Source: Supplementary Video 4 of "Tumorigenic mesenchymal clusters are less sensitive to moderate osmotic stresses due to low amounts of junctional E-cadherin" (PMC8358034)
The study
The authors culture small clusters of non-tumorigenic or tumorigenic cells on fibronectin-coated glass, add polyethylene glycol (PEG 300) to the medium to apply moderate hyperosmotic stress, and measure migration, stiffness and volume. They also ask what part cell-cell adhesions play.

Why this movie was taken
It is the PEG-treated recording of MCF-10A, a non-tumorigenic human breast epithelial line, with 2.5% (v/v) PEG in the medium; a separate movie shows MCF-10A without PEG. Live nuclei are stained with SiR-DNA (shown white on black) and imaged on a confocal microscope with a x20 lens. Coloured squares and dotted trails are overlays, apparently from the Matlab cell-tracking software; the colours seem only to tell tracks apart. Single panel, 96 frames, total duration 8 h (about 5 min per frame if evenly spaced; interval not stated). No clock or scale bar is printed. The movie was identified from its caption number and file order; no label in the frames confirms it.

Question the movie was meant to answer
How do MCF-10A cells in clusters move, how far and how fast, over 8 h in medium with 2.5% PEG?

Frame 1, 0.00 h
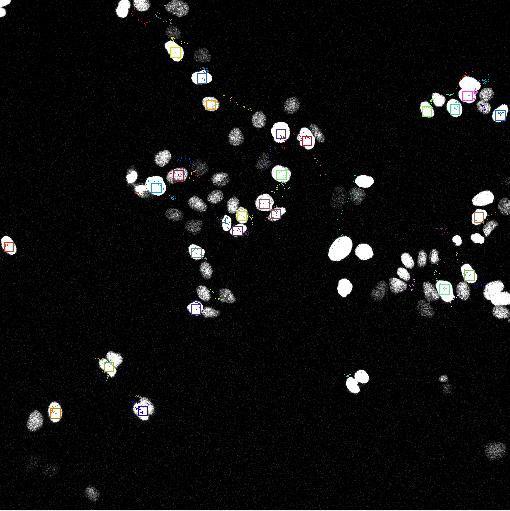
MCF-10A cells are non-tumorigenic breast epithelial cells that grip fibronectin through integrins and hold their neighbours mainly through E-cadherin junctions tied to actin. To migrate, a cell pushes out an actin-rich front, pulls with myosin and releases its rear, while its junctions couple it to the cells alongside. Added PEG 300 raises external osmolarity, by my estimate by about 90 mOsm, and should draw water out of the cells. Losing volume crowds the cytoplasm and can change stiffness, cortical tension and adhesion. The movie asks how far and how fast clustered cells travel under that load over 8 h.

SiR-DNA reports only nuclei, so cell edges and junctions must be inferred. The cells begin as one loose, irregular island with chain-like arms, several smaller groups, and scattered pairs and singles, with much open substrate to move into. Most nuclei are smooth ovals, as expected of interphase cells, and I see no clear mitotic figure. Their brightness varies greatly, probably through dye uptake, DNA content and focal height, and many are saturated, so it is a poor guide to chromatin state. Only some cells are tracked. Trails already extend from nuclei in this first frame, so they may show whole tracks and are not evidence of motion yet.

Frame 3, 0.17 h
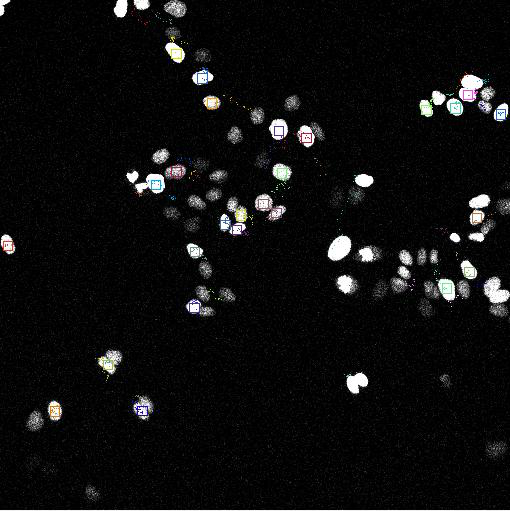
Two neighbouring cells beside the large, bright oval nucleus are abruptly reorganising their chromatin. Their nuclei begin smooth, turn angular by 0.08 h, and by 0.17 h each is a ragged, saturated core inside a dim SiR-DNA haze that reaches past the old nuclear outline. This suggests that DNA has compacted and the nuclear envelope no longer confines the dye, as at mitotic entry, when chromosomes condense and the envelope breaks down within minutes. Early death, with shrinking chromatin and leaking contents, looks similar. Two near-synchronous cells could be sisters dividing together or cells sharing a stress; separation into daughters would favour division, while fragmentation or lasting compaction would favour death.

Elsewhere, nuclei mostly keep their neighbours and shift by a fraction of their own length, partly shared as stage drift would produce. Ten minutes is too short to judge speed under PEG. The trails stay put while the boxes follow the nuclei, supporting the idea that they plot whole tracks.

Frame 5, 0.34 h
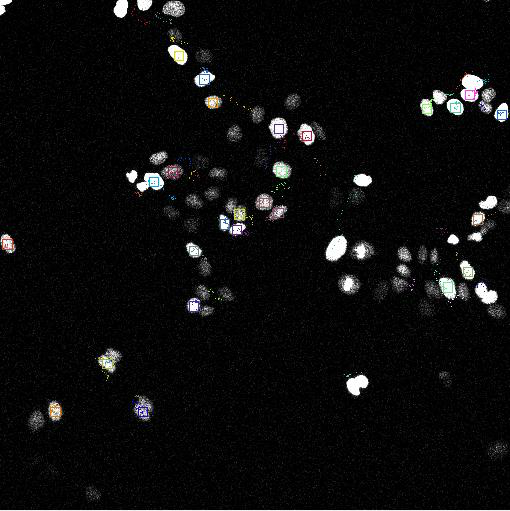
The two cells beside the large oval nucleus now look more like cells in mitosis than dying cells. Over 10 min their ragged SiR-DNA cores tighten into compact ovals centred in a rounder, more even haze. That fits chromosomes congressing toward a metaphase plate while the cell rounds up and dye fills its body. Neither core has split, so pyknosis (chromatin collapse in death) remains possible; separation into two sets would decide it.

Near the right edge, two more cells change the form of their nuclei faster than any interphase neighbour. One saturated, two-lobed nucleus narrows and folds, and farther up another bright nucleus becomes bent. No haze surrounds either yet, so their envelopes still seem to hold the dye. Condensing chromatin just before mitotic entry would look like this; squeezing by actomyosin or by neighbours, or a tilt out of focus, could too. A haze outside the nuclear outline would favour mitosis.

Most island nuclei creep only slightly and keep their neighbours, consistent with continued coupling.

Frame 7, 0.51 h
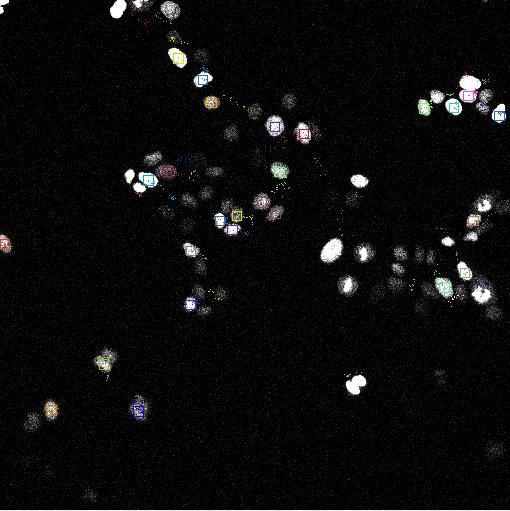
The two right-edge cells with bent or folded nuclei appear to have entered mitosis. Each nucleus opens into a saturated ring or horseshoe of chromatin within a dim SiR-DNA haze by 0.51 h. This fits prometaphase: the envelope has broken down and chromosomes gather around a forming spindle. A nucleus at the top edge also becomes speckled and hazy, but it is partly cut off.

The first two cells keep narrow, upright cores centred in their haze, consistent with metaphase plates seen edge-on; neither has split. So 2.5% PEG apparently does not prevent mitotic entry, though the movie alone cannot show whether it alters its rate.

Most nuclei, including well-separated ones, shift the same way by a fraction of their length, probably largely stage drift; they show little clear migration.

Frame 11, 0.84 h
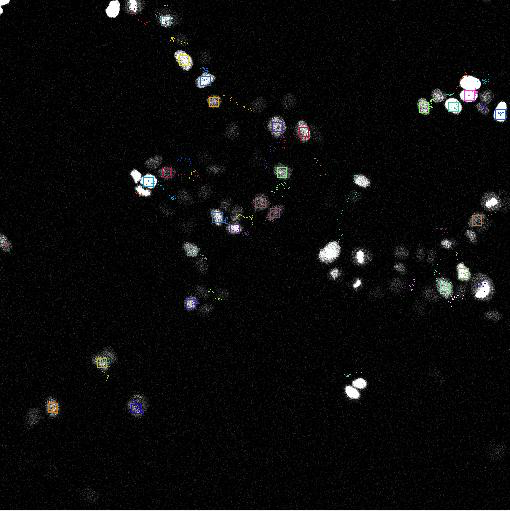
The lower of the two paired cells divides, which settles the earlier doubt: its compact core was a metaphase plate, not pyknosis. Between 0.59 and 0.67 h its chromatin splits into two masses that move apart across the plate, as in anaphase when sister chromatids lose cohesion and the spindle pulls and pushes them apart. Separation roughly doubles by 0.76 h, then slows. The SiR-DNA haze fades around the two small daughter masses, consistent with telophase and cytokinesis, although no membrane is visible. From first condensation to anaphase took about half an hour, so this cell's spindle works on a fairly ordinary timescale in 2.5% PEG.

Its upper neighbour still holds a single plate. At the right edge, both chromatin rings have closed into compact cores by 0.67 h, probably aligning for metaphase. The large oval nucleus becomes rounder and lumpier, perhaps early condensation.

Most other nuclei keep their neighbours and move little; widespread dimming probably reflects focus or bleaching.

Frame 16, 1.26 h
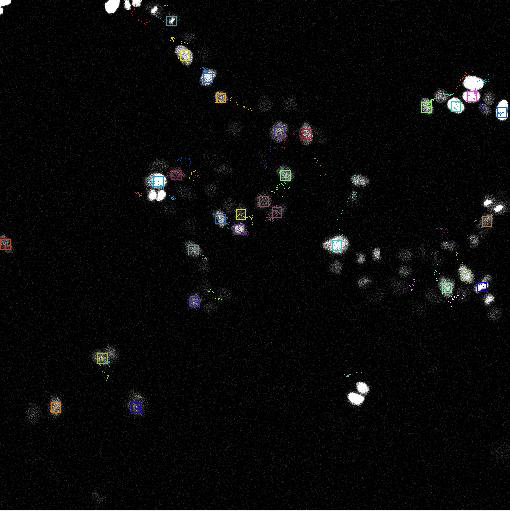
A burst of mitoses now finishes: five anaphases within 25 min show that spindles can assemble and separate chromosomes in 2.5% PEG. The upper of the paired cells and the partly cropped cell at the top edge split at 0.93 h, the lower right-edge cell by 1.01 h, and the upper right-edge cell and a cell in the top chain by 1.26 h. The chain cell's chromatin is hazy at 0.84 h and a plate by 0.93 h. From first visible haze to anaphase these cells took roughly 25 to 50 min. The earliest daughters are dimming, probably as chromatin decondenses and nuclei reform. The large oval nucleus stays in one mass, so early condensation there gains no support.

At the island's left edge, one bright nucleus moves inward about half a nuclear length beyond the shared drift. From 1.18 h a dim SiR-DNA haze spreads around it, so it is probably entering mitosis and its shift may be partly rounding. Two compact, bright bodies that flanked it now lie together beside it; they could be daughter nuclei or pyknotic chromatin. Most other cells keep their neighbours and migrate little.

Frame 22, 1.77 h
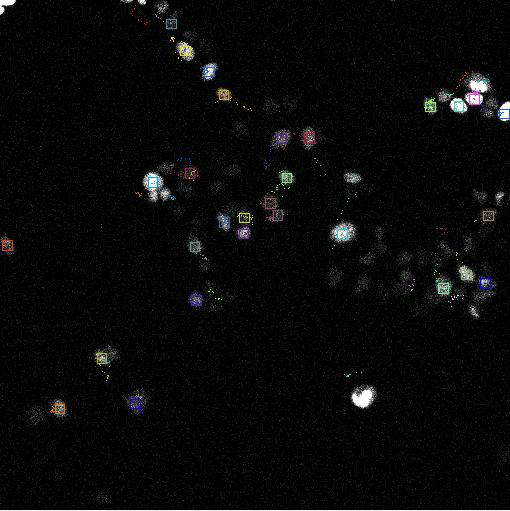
At the open, lower side of the field, an isolated pair of saturated nuclei appears to be one binucleate cell entering mitosis. The two bodies are sharply outlined until 1.35 h; at 1.43 h a single rounded SiR-DNA haze surrounds both, and by 1.60 h they have merged into one notched chromatin mass. Two envelopes opening within one 5-min step suggests a shared cytoplasm, with both chromosome sets pooling on a common spindle. Two overlapping cells, or death, are still possible; clean segregation would argue for mitosis. In the upper-right cluster, a saturated nucleus becomes a core inside haze only at 1.77 h, probably the next mitotic entry.

Recently divided cells are returning to interphase: the upper right-edge daughters and the chain daughters dim, consistent with decondensing chromatin. The two bodies at the island's left edge also dim and separate slightly, favouring daughter nuclei over pyknosis.

Migration is now clearer: a nucleus beside them moves inward about two-thirds of a nuclear length, more than drift explains. Its bright neighbour shifts outward by about a third of a length, but that cell is rounded inside haze, so mitotic rounding may account for its shift.

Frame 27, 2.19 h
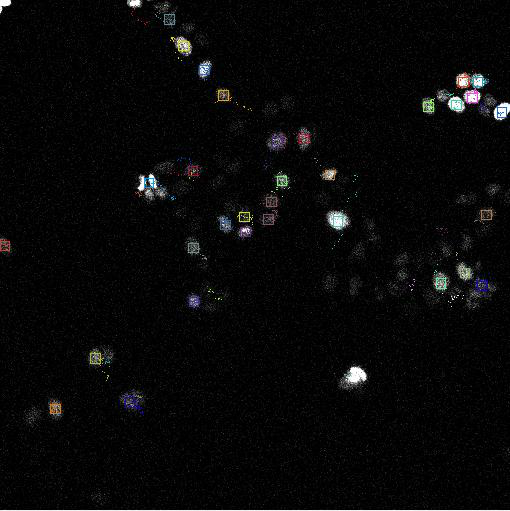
Two more cells segregate their chromosomes. The bright, rounded cell at the island's left edge loses its single SiR-DNA mass between 1.85 and 1.94 h, passes through irregular clumps and holds two parallel upright bars by 2.11 h, as expected for sister chromatid sets in anaphase or telophase. That is about 45 min after haze first spread around its nucleus. The upper-right cell resolves into two bodies by 2.19 h, about 25 min after its hazy core appeared, confirming mitosis.

The isolated lower cell has not segregated. Its core instead becomes eccentric as it moves upward by roughly a nuclear length, with haze trailing behind. This weakens the mitotic reading and favours overlapping cells or a dying, loosely attached one, though delayed mitosis remains possible.

In the island's interior, the large oval nucleus advances about half its length toward the upper side, while the small nucleus above it slides about one length inward beyond shared drift. Probably these cells crawl individually, since dim neighbours hardly follow.

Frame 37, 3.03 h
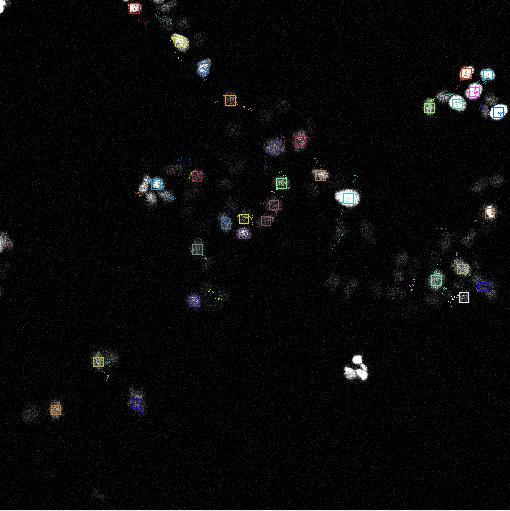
The isolated lower cell splits its chromatin into three masses, which revives the mitotic reading. Its core rounds up at 2.36 h, becomes lobed by 2.61 h, spreads into a bent, linked band at 2.78 h and resolves into three compact bodies, still joined by a thin strand, by 3.03 h as most of the SiR-DNA haze disappears. A cell that pooled two nuclei, and so probably carried extra centrosomes, could segregate on a tripolar spindle like this. Its chromatin began to come apart more than an hour after apparent mitotic entry and resolved after about an hour and a half, slower than the other mitoses here. Apoptotic fragmentation remains a serious alternative; decondensation into three nuclei would favour division.

The large oval nucleus advances about one nuclear length toward the upper side and elongates across its path, while nearby dim nuclei hardly follow. This strengthens the case for individual crawling under PEG.

The left-edge daughters dim and spread among their neighbours, and the upper-right daughters move apart, consistent with post-mitotic respreading. A nucleus at the right side brightens and compacts from 2.61 h, possibly condensing, although a height change could contribute.

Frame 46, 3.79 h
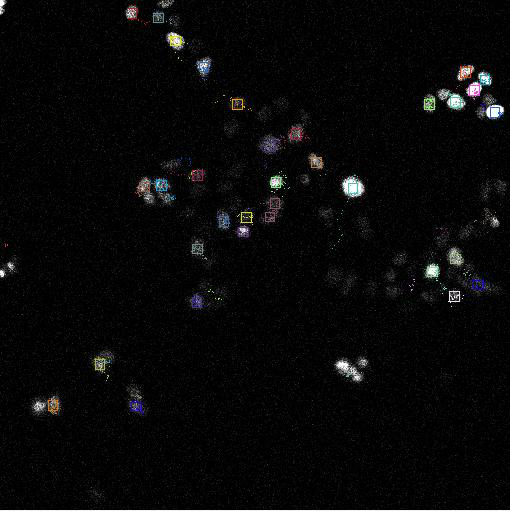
Cells keep entering and leaving mitosis. On the right side the compact nucleus has split by 3.20 h into two small bodies that stay close and fade. At the left edge of the field a single bright mass in haze at 3.71 h becomes two bodies at 3.79 h, a division despite the cropping. In the lower-left pair one dim nucleus turns abruptly at 3.20 h into a bright core inside a SiR-DNA haze, as at envelope breakdown, but it has not segregated by 3.79 h.

The isolated lower cell keeps its three masses linked until about 3.54 h, then they dim and broaden unevenly. Decondensation after a tripolar division would look like this, but apoptosis is not excluded.

Migration becomes more coordinated locally. The large nucleus rounds and advances about half its length upward; its tracked upper-left neighbour moves nearly one length the same way. Several lower-right nuclei also shift up or inward, while the upper-right group barely moves, so drift cannot explain this. Junctional pulling may contribute, but nearby dim nuclei lag. One small, faint body travels upward roughly two nuclear lengths from 3.28 h, perhaps a fast cell, daughter nucleus or fragment.

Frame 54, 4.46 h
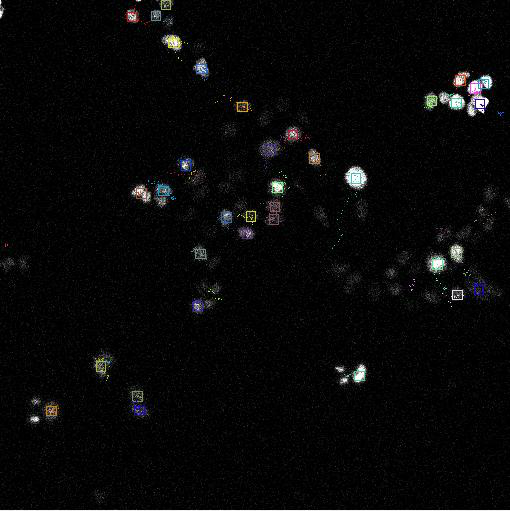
A cell in the lower-left pair divides after an unusually long mitosis. Its core has sat in SiR-DNA haze since 3.20 h and becomes two masses only at 4.38 h, clearly apart at 4.46 h: about 1.2 h, against 25 to 50 min for the earlier divisions. Chromosomes that align slowly would keep the spindle checkpoint active and delay anaphase, but the cause is not visible. Two more cells, the bright one in the island's right half and the left bright one of the right-hand group, also round into saturated cores inside a wider haze by about 4.3 h, probably mitotic. The daughters at the left edge dim and move apart.

The isolated lower group becomes harder to read. Its left mass splits at 4.21 h into two small bodies that separate as in anaphase, while the right pair coalesces and brightens instead of decondensing. Fragmentation or a second, neighbouring mitosis could do this.

At the outer end of the upper-right cluster, the saturated nucleus becomes pear-shaped at 4.21 h and is pressed against its neighbours, about one nuclear length inward, by 4.38 h. Junctional pulling or crawling could draw it in; its track breaks here, so its recorded distance is unreliable. The large nucleus advances nearly another half-length, while several left-island nuclei shift slightly the other way, so drift cannot explain both.

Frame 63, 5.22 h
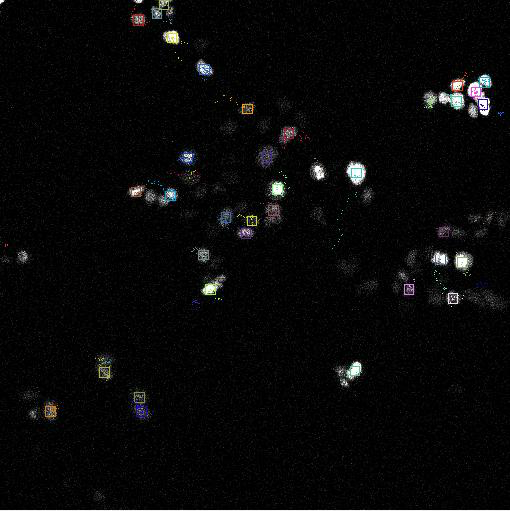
Several cells enter mitosis while much of the island creeps. At the left edge of the field a dim nucleus brightens into a ring of SiR-DNA at 4.80 h and a compact mass in haze by 5.14 h. Beside the large nucleus, the small cell compacts, gains a haze at 5.14 h and moves about one length downward as its box is lost, so its shift is probably partly mitotic rounding. In the right-hand group, the left rounded core splits at 4.88 h into two bodies that lie side by side by 5.22 h, probably a division, though daughters overlap too closely to be sure; its right neighbour rounds into haze by 5.22 h. The bright cell in the island's right half stays rounded and undivided.

At the island's lower tip, one nucleus brightens abruptly between 4.46 and 4.55 h and moves over one nuclear length up and inward by 4.88 h, then slows. Rapid contraction, rounding or junctional pulling could do this. Its original track ends and another box takes over, so its recorded distance is unreliable.

The large nucleus slows, advancing only about a quarter length. The lower-left daughters dim and broaden, consistent with decondensation. The isolated group's small bodies fade without forming clear nuclei.

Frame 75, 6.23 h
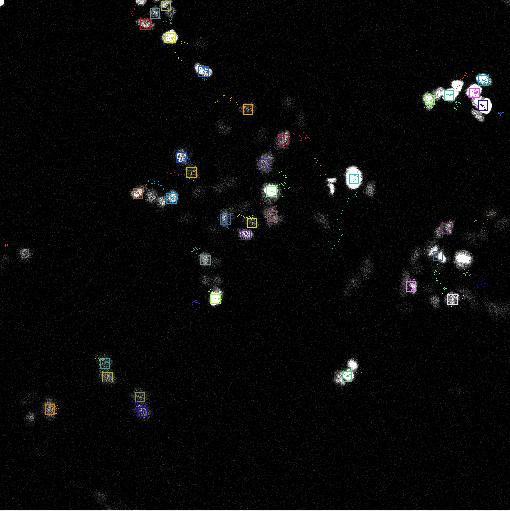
The small cell beside the large nucleus divides, confirming that its compaction was mitotic rounding. Its chromatin is a tight core in SiR-DNA haze, splits into two masses at 5.98 h, about 50 min after haze appeared, and forms two bars nearly at right angles by 6.23 h, as when a daughter set turns while the spindle disassembles. Three other rounded cells do not divide: the left-edge cell, the right cell of the right-hand group and the bright cell in the island's right half all hold a single saturated mass in haze for about an hour or more. They look held before anaphase, as expected if the spindle checkpoint is not satisfied.

Migration remains local and reversible. The large nucleus retreats about a quarter of its length, while the bright lower-tip nucleus moves down by roughly half a length, undoing some of its inward move. In the upper-right cluster one bright nucleus is drawn about two-thirds of a length against a former daughter. Between the island and right-hand group, two dim nuclei circle each other and end in line, elongated; paired cells probably pull on a shared junction while crawling.

In the right-hand group, the two left bodies overlap and part again, as daughters lying on each other would. The isolated group's coalesced mass separates again into bright, compact bodies, its fate still open.

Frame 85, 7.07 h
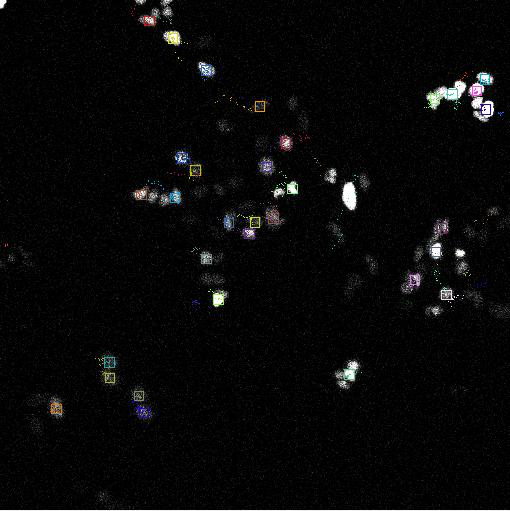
Three cells that had waited in mitosis now segregate their chromosomes within about 15 min. The left-edge cell splits at 6.40 to 6.48 h, the bright cell in the island's right half passes through an irregular form at 6.40 h and holds two bodies by 6.57 h, and the rounded right cell of the right-hand group splits between 6.57 and 6.65 h. Haze had surrounded their chromatin for roughly 1.3 h, more than 2 h and 1.4 h, against 25 to 50 min for the first divisions. Late mitoses therefore run slower, yet still reach anaphase. PEG, dye and light, or crowding could be responsible; nothing here separates them. One island daughter inherits the track box, so its apparent step toward the open side partly reflects division.

In the right-hand group's left part, a second body detaches at 6.48 h, then one compact nucleus remains, probably because the bodies overlap.

The large nucleus narrows and lengthens abruptly by 6.57 h and retreats about three-quarters of its length, losing its box. Its dim neighbour moves the opposite way, so drift is insufficient; actomyosin pulling or lateral squeezing is plausible. Most other island cells shift only slightly. The daughters beside the large nucleus round up and dim, while the isolated bodies fade and rearrange without a clear outcome.

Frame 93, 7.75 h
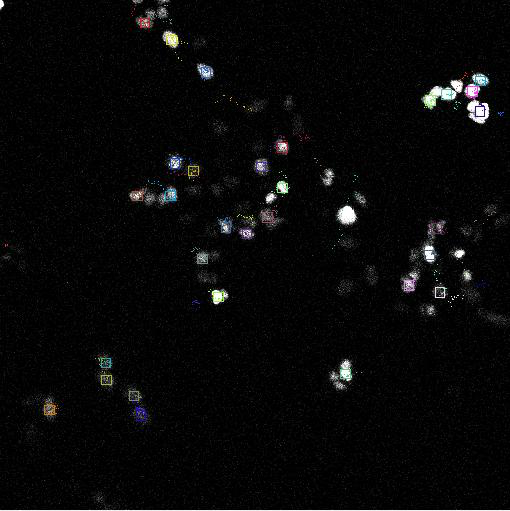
The cell with the large nucleus keeps retreating, and now neighbours go with it. Its nucleus moves down by about two-thirds of its earlier length, fastest before 7.5 h, while shortening from a long ellipse to a near-circle by 7.66 h. That fits release of whatever squeezed or stretched it, though tilt could contribute; no mitotic figure appears. The dim neighbour beside it, which had moved the opposite way, now descends almost as far, and another below also shifts down, so junctional pulling or shared crawling is plausible. This cell has undone much of its earlier advance: in PEG it can move, but with poor persistence.

In the right-hand group, the two sisters from the 6.65 h division move apart by about half a nuclear length. The dimmer one brightens and compacts by 7.49 h; a new condensation is unlikely so soon after division, so a height change or early pyknosis is more plausible. The left-edge daughters fade as their chromatin decondenses. The recent daughters in the island's right half move slightly inward together. Most other nuclei show mainly a small shared drift. The isolated bodies persist without clearly resolving their fate.

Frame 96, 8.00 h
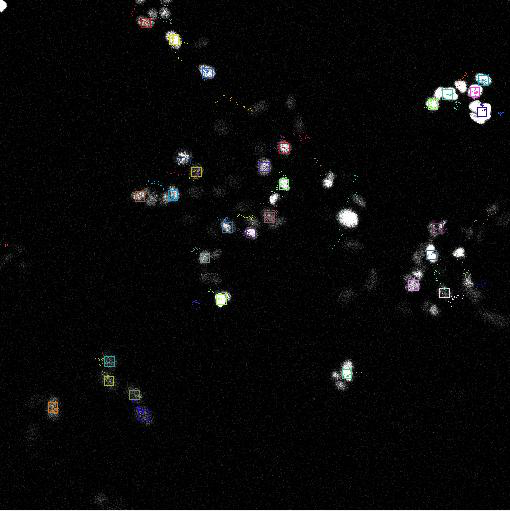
The recording ends with most MCF-10A cells still creeping beside the same neighbours and mainly sharing a small drift. One left-edge island cell is an exception: its nucleus moves up and inward by roughly half a length beyond that drift, mostly after 7.83 h, while its dim neighbour hardly follows. Its box disappears as it moves, so tracking may underestimate such bursts, which probably reflect local traction or junctional pulling. The large nucleus almost stops retreating and broadens into an oval, consistent with an easing of lateral squeezing.

In the right-hand group, a small compact nucleus dims and lengthens by 7.83 h, favouring respreading or a height change over lasting pyknosis, while another nearby stays compact. The isolated bodies remain dense, so their fate is unresolved.

Over 8 h in 2.5% PEG, cells continued dividing and making short, often reversible moves, with limited net spread. Whether PEG slowed or speeded migration requires the untreated movie and calibrated distances.

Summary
MCF-10A cells crawl by gripping fibronectin and contracting actomyosin, while junctions tie each cell to its neighbours. PEG should pull water out of them, but volume, stiffness and junctions are not visible here; SiR-DNA shows only nuclei. Under 2.5% PEG the cells kept dividing. A cluster of mitoses began by 0.17 h, with six anaphases between 0.67 and 1.26 h (one partly cropped), and further divisions followed until 6.65 h. Early intervals from haze to anaphase were roughly 25 to 50 min; five later ones ran from about 50 min to more than 2 h.

Movement was uneven. Most cells crept and kept their neighbours, so the island stayed loose and barely spread. The large-nucleus cell advanced about three nuclear lengths by 5.22 h, then retreated, ending about one length from its start. Two upper island cells instead moved steadily inward. At the upper right, the outer cell was drawn into its cluster around 4.4 h. Differing directions rule out drift as the sole cause; junctional pulling probably contributes.

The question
The movie answers this partly. Clustered cells in PEG mainly creep individually, with short bursts and some local co-movement, and show no collective outward migration. Of 23 nuclei followed almost throughout, the median net shift was about 0.7 nuclear lengths and about two-thirds stayed under one; the most mobile cover two to three. The large-nucleus cell averaged roughly 0.6 nuclear lengths per hour over its advance; bursts were faster. The frames at 0.00, 3.03, 5.22 and 8.00 h show its advance and retreat.

Tracked the same way, the paper's untreated MCF-10A recording gave a similar median net shift over 4 h (about 0.6 nuclear lengths in both), with the fastest tenth reaching about 1.2 lengths in PEG and 1.0 without. With one field each, this shows no large PEG effect and cannot settle a small one. Distances in micrometres are unavailable without a scale. Focus changes, drift, lost boxes and divisions distort tracks, and bright nuclei may be over-represented.

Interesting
1. Two upper island cells moved inward: the lower chain cell by over two nuclear lengths by 5.22 h, the other by nearly two by 8.00 h. The upper-right cluster also compacted. Junctional tension may outweigh outward crawling. The movement is fairly certain, the cause a guess. Test: image E-cadherin and traction forces, and block E-cadherin or myosin.

2. Late mitoses were slow: the lower-left, left-edge and right-hand cells waited about 1.2 to 1.4 h, and one island cell over 2 h, before anaphase. The slowing is fairly certain, its cause is not. An untreated cell also took about 1.3 h late in its recording, while an early one took about half an hour, so PEG need not be the cause. Illuminated SiR-DNA entangles chromosomes, although it left mitotic duration unchanged in four other lines [PMC10509460]. Test: vary PEG, dye and light separately and image a checkpoint reporter.

3. The large nucleus never visibly divided, and the isolated pair, probably one binucleate cell, formed three chromatin masses by 3.03 h with no clear outcome. Polyploidy and tripolar mitosis are possible; apoptosis is an alternative for the pair. Confidence is low. Test: measure DNA content and image centrosomes, tubulin and caspase activity, varying SiR-DNA dose because the dye can itself cause DNA damage [PMC5962532].

